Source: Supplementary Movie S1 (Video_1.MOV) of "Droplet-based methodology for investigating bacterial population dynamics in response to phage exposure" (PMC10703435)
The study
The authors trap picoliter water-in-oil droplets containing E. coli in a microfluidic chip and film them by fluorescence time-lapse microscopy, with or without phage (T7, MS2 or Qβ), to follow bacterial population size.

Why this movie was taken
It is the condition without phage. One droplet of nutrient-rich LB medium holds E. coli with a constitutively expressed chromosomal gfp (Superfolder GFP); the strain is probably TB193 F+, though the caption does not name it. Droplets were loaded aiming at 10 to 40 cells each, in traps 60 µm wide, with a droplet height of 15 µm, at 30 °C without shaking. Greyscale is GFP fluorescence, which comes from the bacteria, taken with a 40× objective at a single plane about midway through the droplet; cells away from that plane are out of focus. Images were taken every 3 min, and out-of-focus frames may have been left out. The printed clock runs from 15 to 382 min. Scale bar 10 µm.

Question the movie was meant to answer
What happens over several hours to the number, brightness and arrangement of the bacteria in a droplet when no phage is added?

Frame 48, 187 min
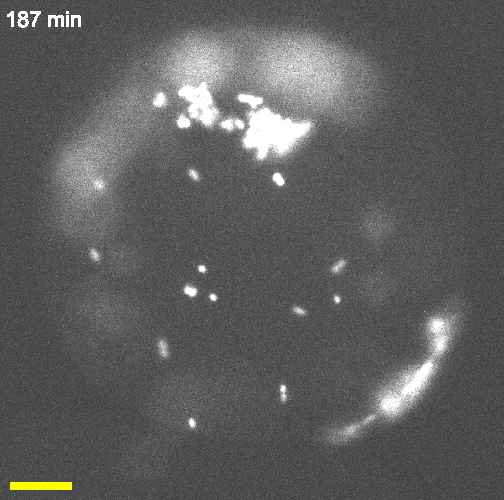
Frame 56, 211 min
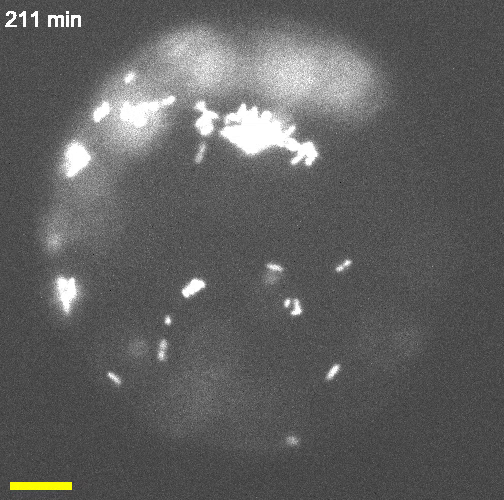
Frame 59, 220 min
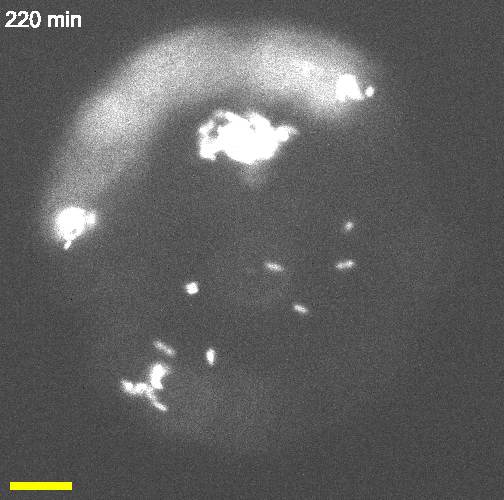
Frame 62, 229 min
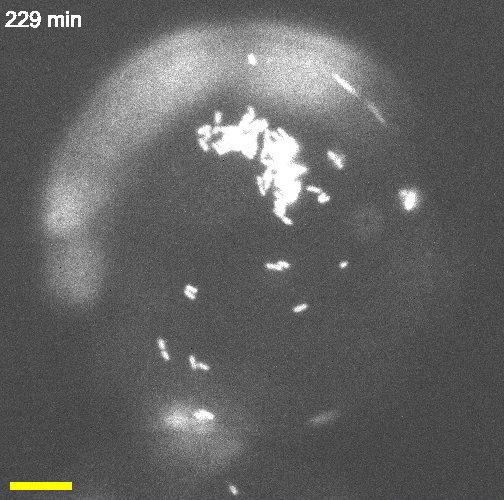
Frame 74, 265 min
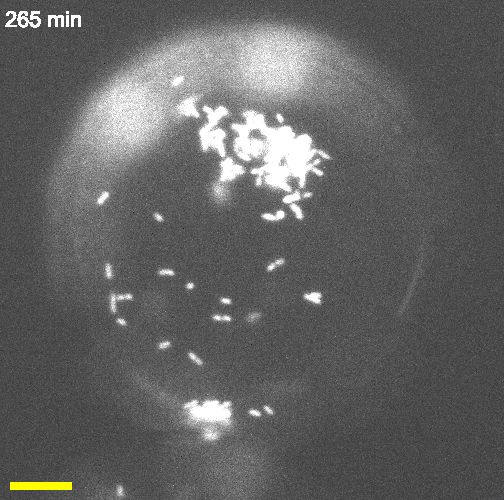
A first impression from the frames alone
Interface clumps may be one mobile pool that switches between docking places. Seen: the crescent at the lower side edge (187 min) is gone at 190 min, when a row of cells lies on the lower interface. Later the lower clump is missing or much reduced at 286, 304 and 361 min, and those same frames show a crescent or long arc on the side edge. At 313, 322, 334, 343, 352 and 376 min the lower clump is back and the side edge has little more than faint streaks. Earlier, a clump at one side edge (51-57 min) was followed by a file of similar size at the opposite edge (63-81 min). Inference: the notes treat these as separate gatherings, but the alternation suggests a roughly conserved group sliding along the interface over tens of micrometres in one interval, carried by flow or by cells swimming along the boundary.

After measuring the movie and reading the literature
A bacterial clump rides the droplet's rim
In the one phage-free droplet filmed, the clump at the lower edge nearly vanished in 9 of 48 late frames, and in 7 of those 9 a streak of roughly matching brightness lay elsewhere on the rim, so one loose clump probably moves around the edge, though what moves it was not tested.

The tests that would settle the cause (fast filming, beads, a non-motile strain, z-stacks) cannot be run here. What can be tested is whether light lost at the lower edge appears elsewhere on the rim, and usually it does.

All the frames the reader named were checked with their neighbours. With the rim unwrapped, the lower edge nearly empties in 9 of the 48 frames from 66 to 113. In 7 of the 9, an arc elsewhere on the rim holds 0.7-1.5 times the missing light, for example 238 against 202 in frame 81 and 120 against 112 in frame 105. The other two, frames 89 and 96, were not matched. Lower and side signals are anticorrelated (Pearson -0.69, variance ratio 0.31; -0.71 with a stricter background). Against this, the rank correlation falls to -0.32, so a few large events carry the result, and in 7 of 14 frames with a strong side signal the lower clump is still there, mostly because the top-left glow changes. The arc windows were chosen by eye and the docked clump is saturated.

Four arcs (frames 65, 73, 87, 106) are 26-39 um long but 2.4-3.6 um wide, beside sharp interior cells. Defocus spreads light in all directions and stage motion smears everything, so motion along the rim during exposure fits best, although my roughness index did not cleanly tell smears from chains of cells. If the paper's 100 ms exposure applies, the longest arcs imply a few hundred um/s, faster than swimming. That makes flow likely, not shown. The lower edge is the usual resting place; the late side arcs look like transit, so the reader's two docking places are not supported there.

The earlier transfer from the right edge at 57 min to the top-left at 60 and left edge at 63 min is one event, with similar brightness and sharp cells. Swimming is not excluded.

None of the four other movies opened showed the alternation, but they were sampled incompletely, only 14 detector-flagged frames were re-viewed, and all contain phage. The claim therefore covers one droplet.

The paper says motility mixed cells in and out of focus and that large aggregates were mainly static; Figure 2A averages each droplet. Figure 4, a summary of means, was read only as a caption. The nearest work opened, PMC11536124, uses oil flow to spin cells inside trapped droplets at 80-160 um/s. What remains new is a growing bacterial clump apparently doing this unasked.

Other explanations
1. Separate clumps going in and out of focus: for, single plane, 2 unmatched disappearances, 7 strong side signals with the lower clump present; against, long arcs are stretched along the rim up to about 15-fold, unlike defocus, and losses match gains in 7 events. 12%. A z-stack is missing.
2. Swimming along the boundary: for, authors invoke motility and the early transfer needs only modest speed; against, long smears if the exposure was 100 ms. About 20% for late arcs; open for the early transfer.
3. Static file or sheet of cells along the rim: for, frame 48 is granular and the roughness index overlaps; against, long arcs vanish by the next frame. 8%.
4. Droplet rotation or stage motion during exposure: against, central clump and interior cells stay sharp and in place. 3%.
5. Neighbouring droplet's cells confusing the lower signal: cells do lie below the contact line. 5% as the main cause.
6. Splicing, bleaching or display scaling: under 2%.
(2 concerns the carrier, so it overlaps the one-clump reading.)

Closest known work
PMC11536124 (opened, passages): oil flow past picoliter droplets in circular trap wells drives microvortices that rotate and orbit enclosed cells, at flow velocities of 80-160 um/s. Same: trapped water-in-oil droplet, recirculation, similar speed scale. Differs: deliberate perfusion and single mammalian cells. Left as new: a growing bacterial clump in a nominally still droplet that rests at one place on the rim and at times moves; this is one droplet, and flow was not measured.
Abstracts only: PMC8304737 (cells orbiting in droplets in a channel); PMC6841940 (magnetotactic bacteria form a vortex in droplets under a field); PMC5822344 (E. coli microcolony rafts circling at an air-liquid interface).
Source PMC10703435: opened.

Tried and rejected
Automated circle fit: too loose at the flattened margin, replaced by a hand-chosen centre and band. Left sector in frames 61-65 is inflated by slow glow, so the test was repeated from frame 66 with a rolling background. Elongated-transient detector: 73 hits in 52 frames of the main movie, but also 6, 14, 68 and 247 hits in Videos 2-5, so it is not specific and is not evidence of presence or absence. Roughness index: did not separate smears from granular chains. Direction of travel could not be read.

